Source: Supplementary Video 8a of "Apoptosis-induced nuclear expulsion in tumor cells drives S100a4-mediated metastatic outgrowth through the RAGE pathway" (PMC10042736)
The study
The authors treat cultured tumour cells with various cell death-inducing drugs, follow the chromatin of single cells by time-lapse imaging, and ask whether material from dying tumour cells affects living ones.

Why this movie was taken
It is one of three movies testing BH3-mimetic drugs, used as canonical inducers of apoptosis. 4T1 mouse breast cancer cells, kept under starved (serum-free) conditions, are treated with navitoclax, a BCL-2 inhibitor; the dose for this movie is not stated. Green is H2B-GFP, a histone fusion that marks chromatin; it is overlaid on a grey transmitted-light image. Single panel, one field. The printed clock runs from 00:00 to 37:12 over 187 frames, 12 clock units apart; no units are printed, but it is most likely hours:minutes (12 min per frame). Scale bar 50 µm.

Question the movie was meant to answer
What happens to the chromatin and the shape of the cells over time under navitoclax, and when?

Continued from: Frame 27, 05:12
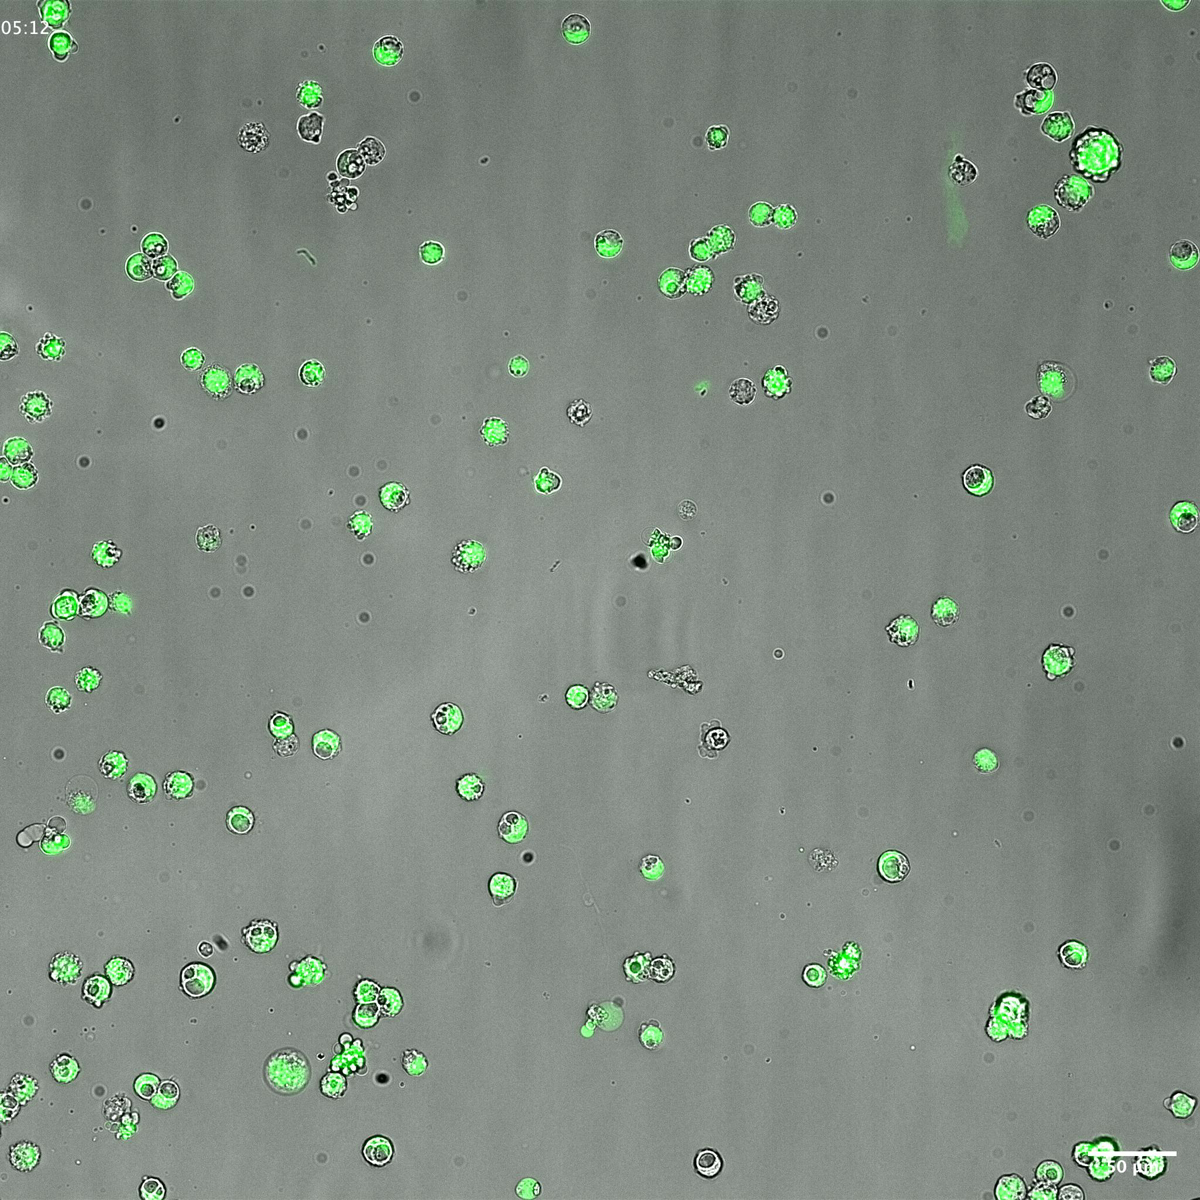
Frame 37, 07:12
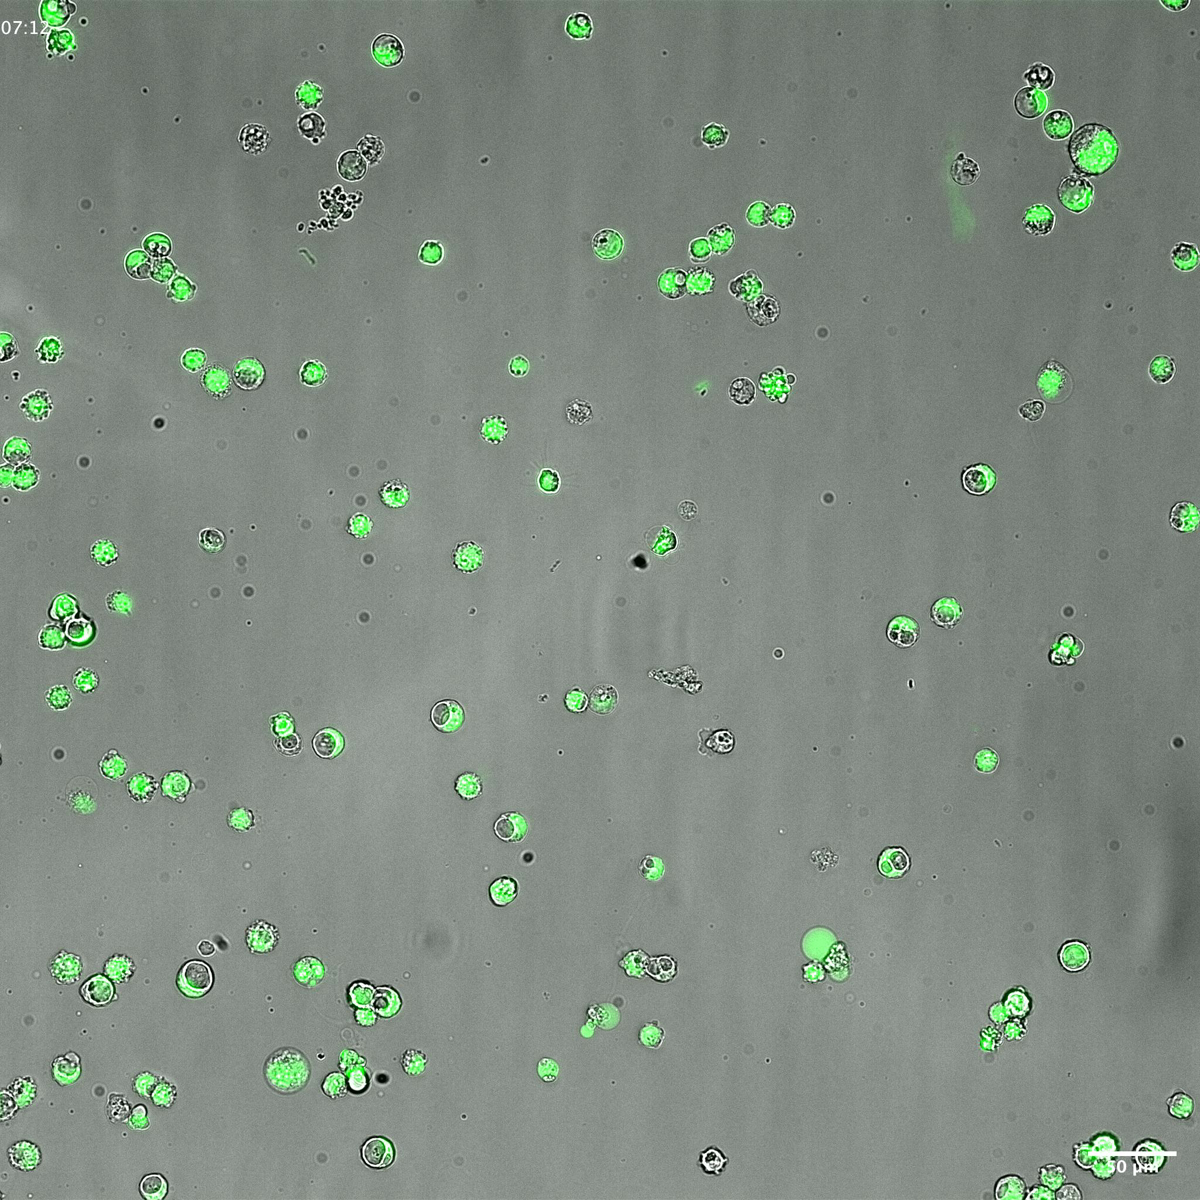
Chromatin expulsion follows break-up in a second cell. The large lower centre-right cell that fragmented around 03:12 keeps its H2B-GFP-bright bodies until 06:48; at 07:00 three filled balloons stand around a dark, grainy remnant, about four hours after break-up. The largest keeps its signal at 07:12, but the two smaller ones have already faded or gone, so some of the material escapes their boundary. The simultaneous emptying of the remnant makes loosened chromatin leaving the nucleus, perhaps active nuclear expulsion, a better reading than slow leakage; passive secondary necrosis is not excluded. The beads of the cell with little H2B-GFP have instead scattered, so apoptotic bodies can separate physically.

New deaths remain staggered: two knobbly cells on the right side have become clusters of bright bodies. The long-beaded lower-left cell has drawn its lobes in, and from 05:36 is a smooth sphere with patchy bright chromatin that does not bleb again; rounding here may be the loss of contraction in a dying cell rather than recovery.

Several vacuolated cells now hold one large compartment where there were several, strengthening the case for fusion. One lower-left cell lost its vacuole by 06:12 and became knobbly, perhaps by emptying or collapsing it.

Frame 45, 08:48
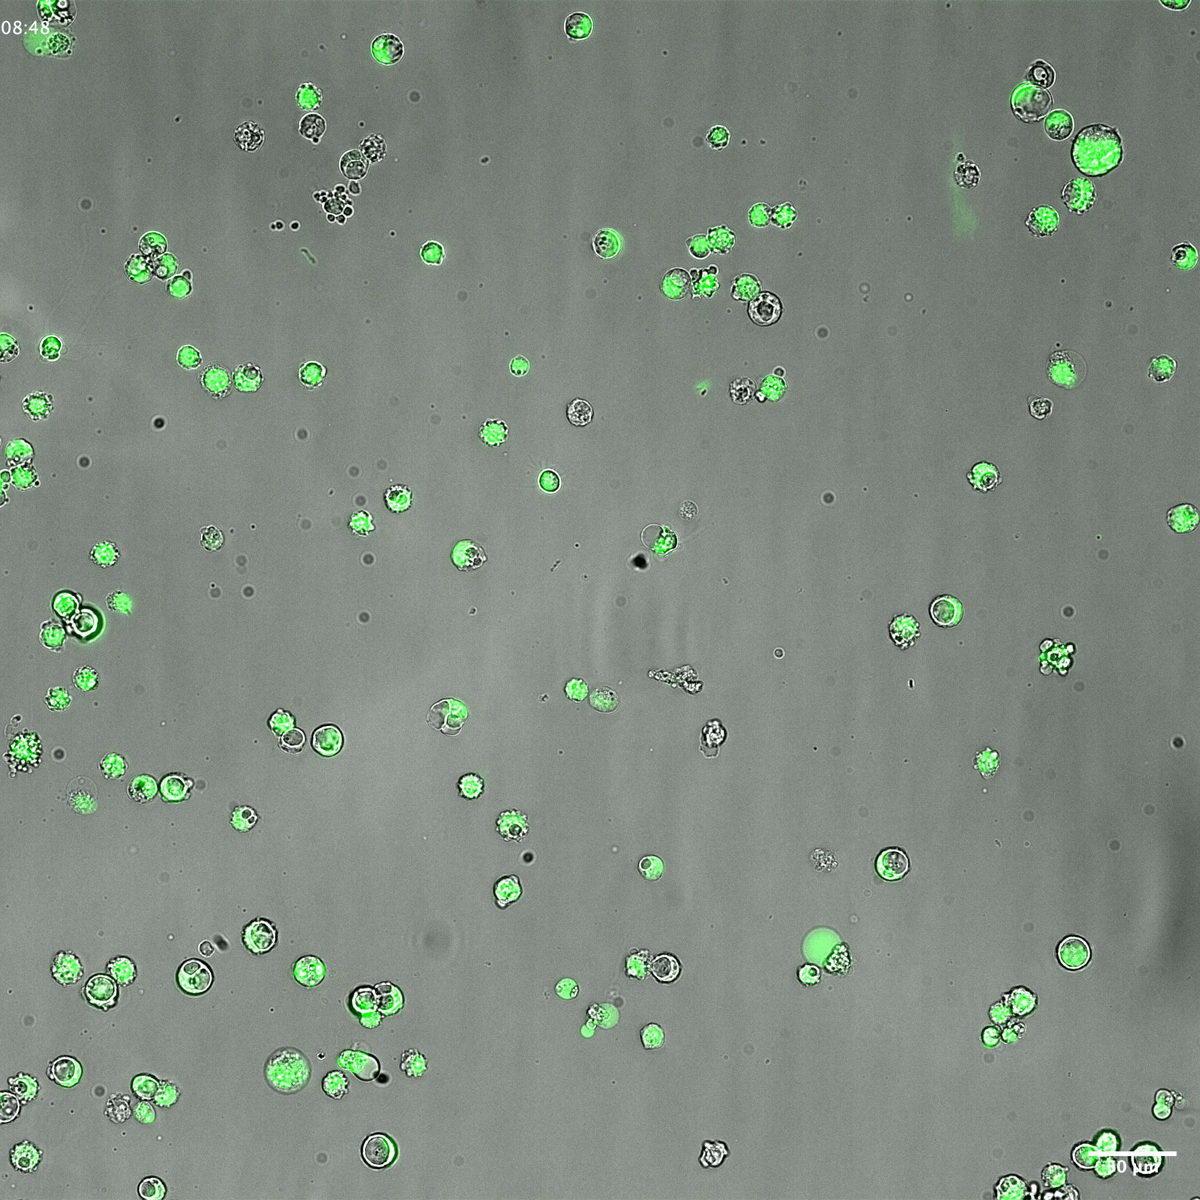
Vacuolation and blebbing now look like interchangeable states in cells that have not yet fragmented. A cell left of centre near the lower middle carried one large compartment at 07:48, then shrank it, turned knobbly by 08:12 and had no obvious vacuole by 08:48. Two right-side vacuolated cells also became knobbly, while several knobbly cells smoothed and gained clear compartments, including one without detectable H2B-GFP. Cortical contraction probably helps empty or collapse vacuoles, though it may only follow their loss.

Vacuolation can also end abruptly. One cell stayed smooth around its large vacuole until 08:36, but by 08:48 its outline had buckled into several thin-walled lobes, suggesting membrane or cortex failure.

Apoptosis still takes single cells: one in the upper-centre cluster has beaded into H2B-GFP-bright bodies. A third cell expels its chromatin. At the upper-left edge, a blebbing cell sheds small beads but keeps bright chromatin until 08:24; by 08:36 a filled balloon has burst from it and its body has dimmed, again within one 12-minute step. The large balloon at lower centre-right keeps its even signal, whereas the last of its small neighbours had vanished by 07:24, so some balloons hold histone and others lose it.

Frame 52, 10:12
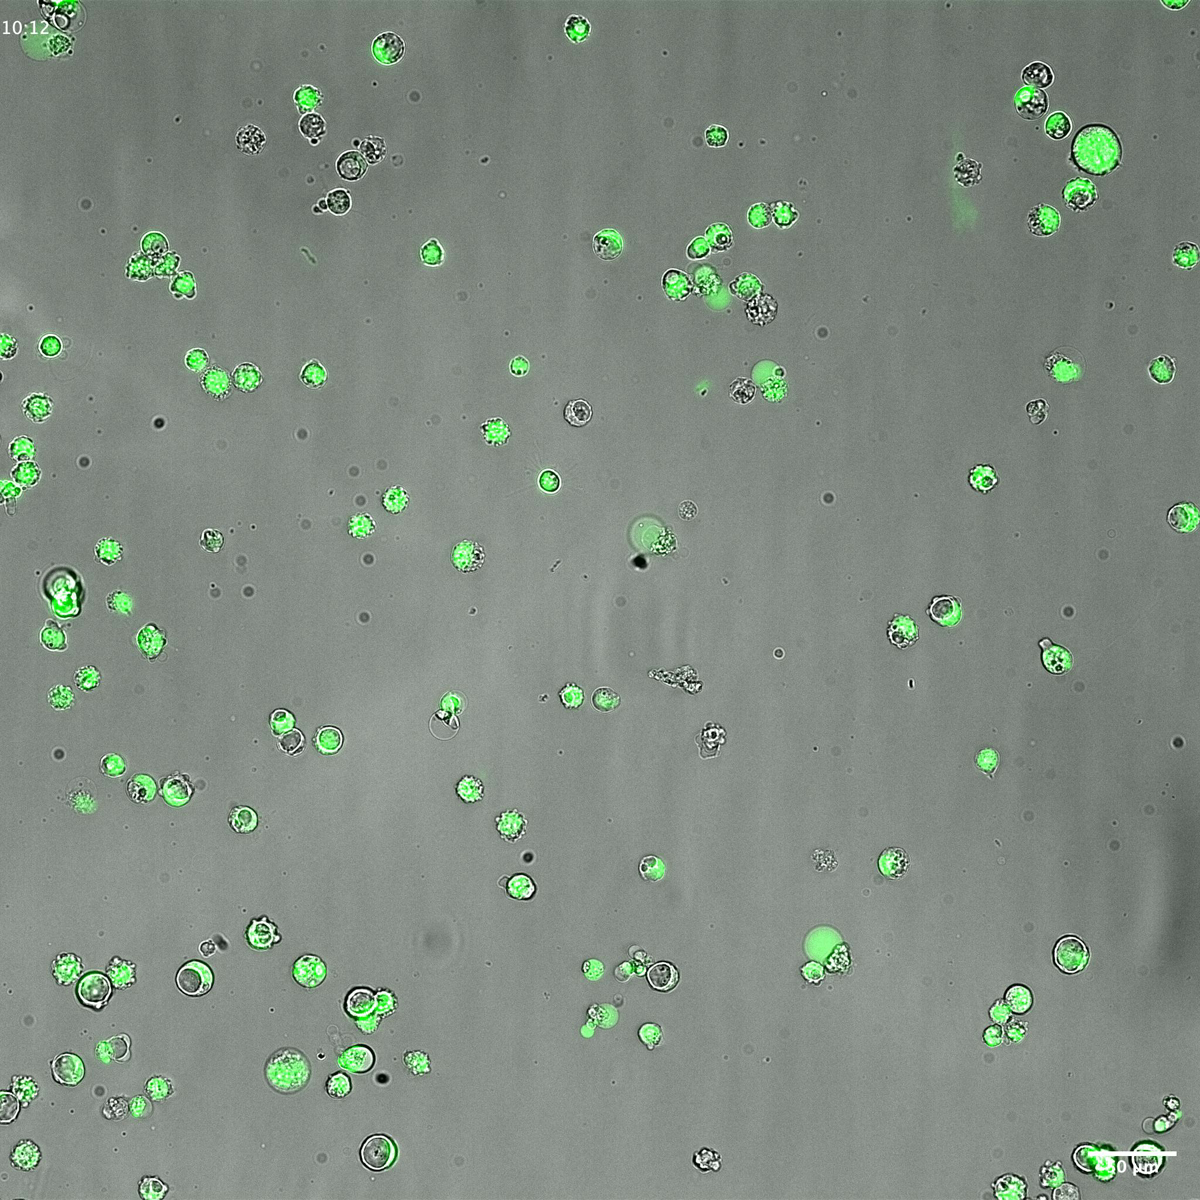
Three more remnants expel H2B-GFP, each almost at once. In the central cell a clear balloon stays empty until 09:24; a larger faint halo then swells outward and is evenly filled by 09:48, with the old balloon's outline still visible inside it. The label therefore forms an expanding body of its own rather than simply filling the old bleb. In the upper-centre clusters two filled balloons appear between 10:00 and 10:12, without a clear stage, as the cells behind them turn dim and grainy. Decondensing chromatin bursting from the nucleus fits this best, although freed histone alone remains possible.

The lower of those two cells was beaded at 08:00, had rounded by 09:24 and released its chromatin at 10:12, so rounding after beading does not mean survival. The multilobed cell on the right has likewise rounded up around one nuclear mass with a single bleb; its lobes were still connected, but its fate is open.

The buckled, vacuolated cell became a small bright body beside an empty balloon by 10:00, so ballooning does not always draw in chromatin. A lower-left cell has likewise opened into a clear balloon with diffuse H2B-GFP beside it.

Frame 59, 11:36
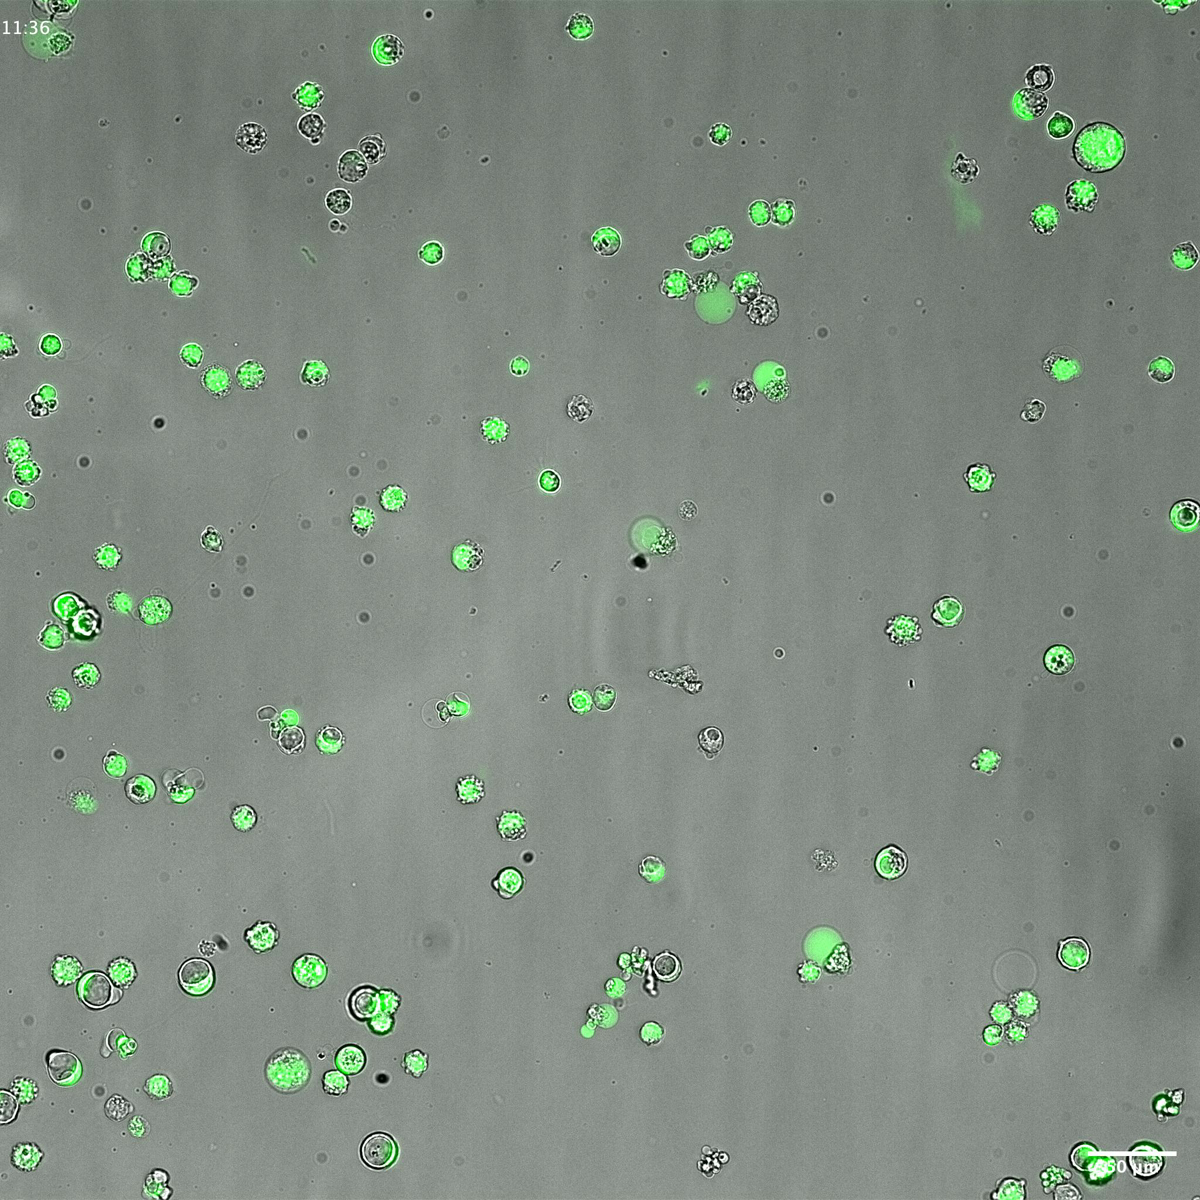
Two routes out of the vacuolated state are now visible. In the lower-left trio, a smooth cell with a clear compartment turned knobbly by 10:48, with clumped H2B-GFP, and by 11:36 had split into bright pieces and clear balloons: blebbing, then fragmentation, as in apoptosis. A neighbour further left instead buckled around 11:24 into thin-walled clear lobes over a bright crescent of chromatin, which favours cortex or membrane failure.

A third cell, heavily beaded when it drifted in from the left edge around 08:24, had drawn in its beads by 10:24 and since 10:48 has been a swollen, pale-edged body with speckled H2B-GFP. Its loss of beads is thus a late stage of dying, probably as contraction stops and the membrane barrier fails.

The balloon in the upper-centre cluster kept growing and filled evenly with H2B-GFP, while the lower centre-right one has kept its signal since 07:00, so its boundary can hold histone for over four hours. A newer lower-right balloon has no detectable H2B-GFP, so ballooning and histone release are separable.

The once-multilobed right-side cell has withdrawn its last bleb and is a still, smooth sphere with mottled chromatin, which need not be recovery. Another knobbly cell has smoothed around one large vacuole.

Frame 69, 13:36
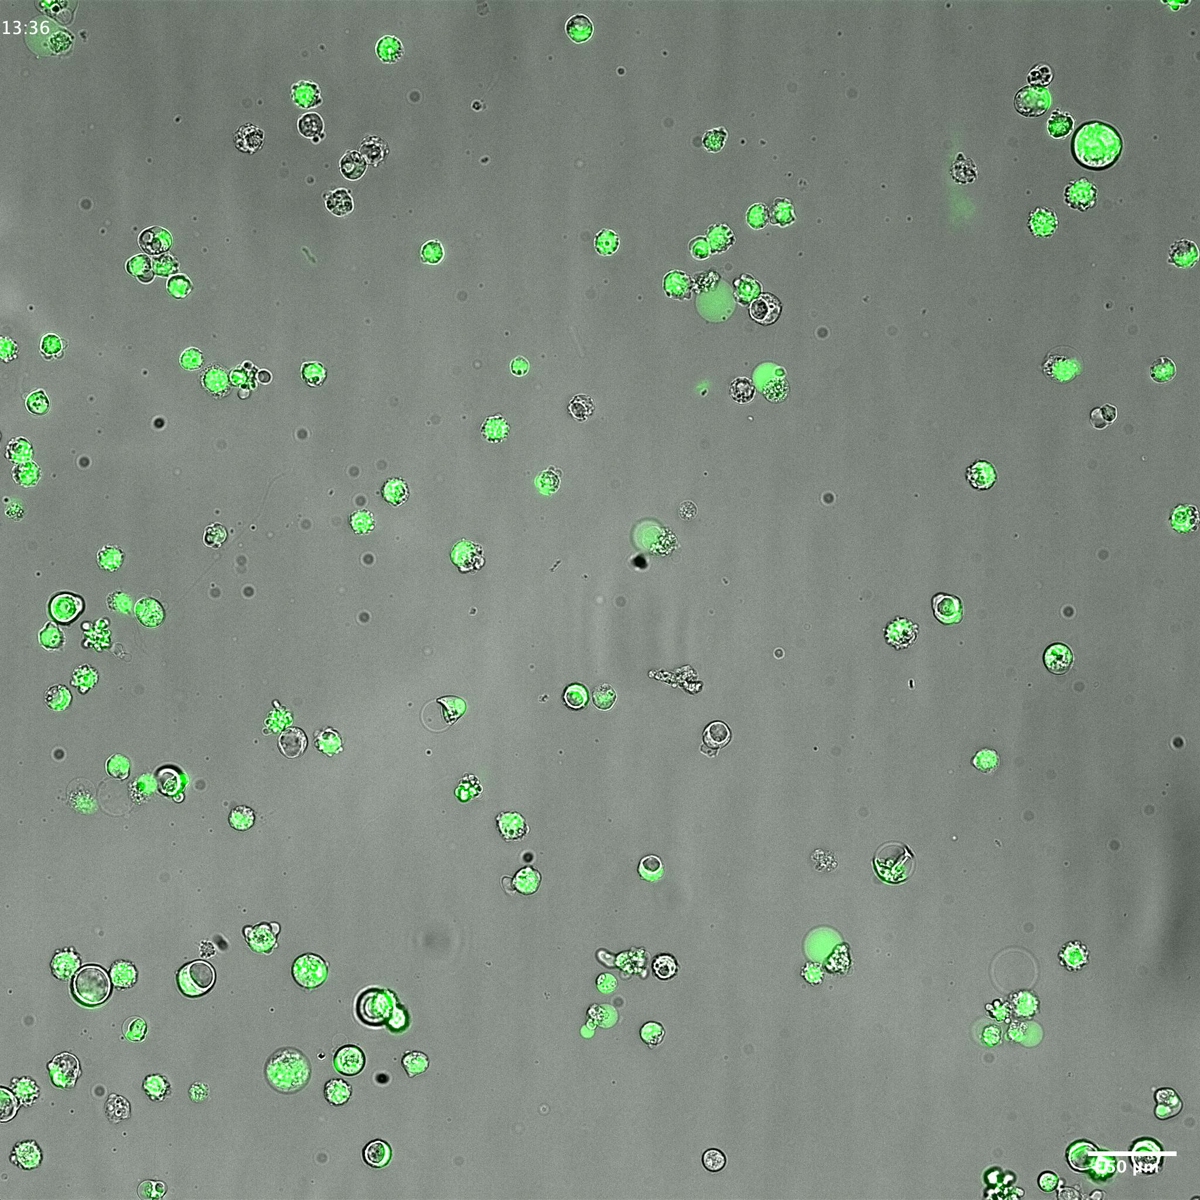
Apoptosis is still claiming cells one at a time. At left, one of two touching cells becomes lobed by 12:00, stretches into a chain of pieces by 12:12 and, by 13:00, is a star-shaped cluster of H2B-GFP-bright bodies apart from its intact neighbour, so execution probably depends on each cell's own mitochondrial threshold. Two knobbly cells fragment around 13:00, following the bleb-first route. A heavily beaded, unlabelled cell near the bottom edge is round by 13:36, so its lobes were still connected.

Buckling may be reversible, as one of the lower-left pair regains a smooth outline around a vacuole, though contact makes identities uncertain; its partner has become diffuse beside an empty balloon. By contrast, a right-side vacuolated cell opens after 12:36 into a thin-walled balloon, with chromatin pressed to one side.

Chromatin release takes several tempos. Left of centre, a smooth, bright cell intact at 12:48 has H2B-GFP bulging from a dimmed, grainy body by 13:00. In the lower-right cluster a balloon still clear at 11:48 is faint at 12:00 and evenly filled by 12:36, while the older one beside it stays empty. At the left edge, a smooth bright cell becomes a dim, speckled remnant between 13:00 and 13:12, suggesting abrupt rupture with histone loss.

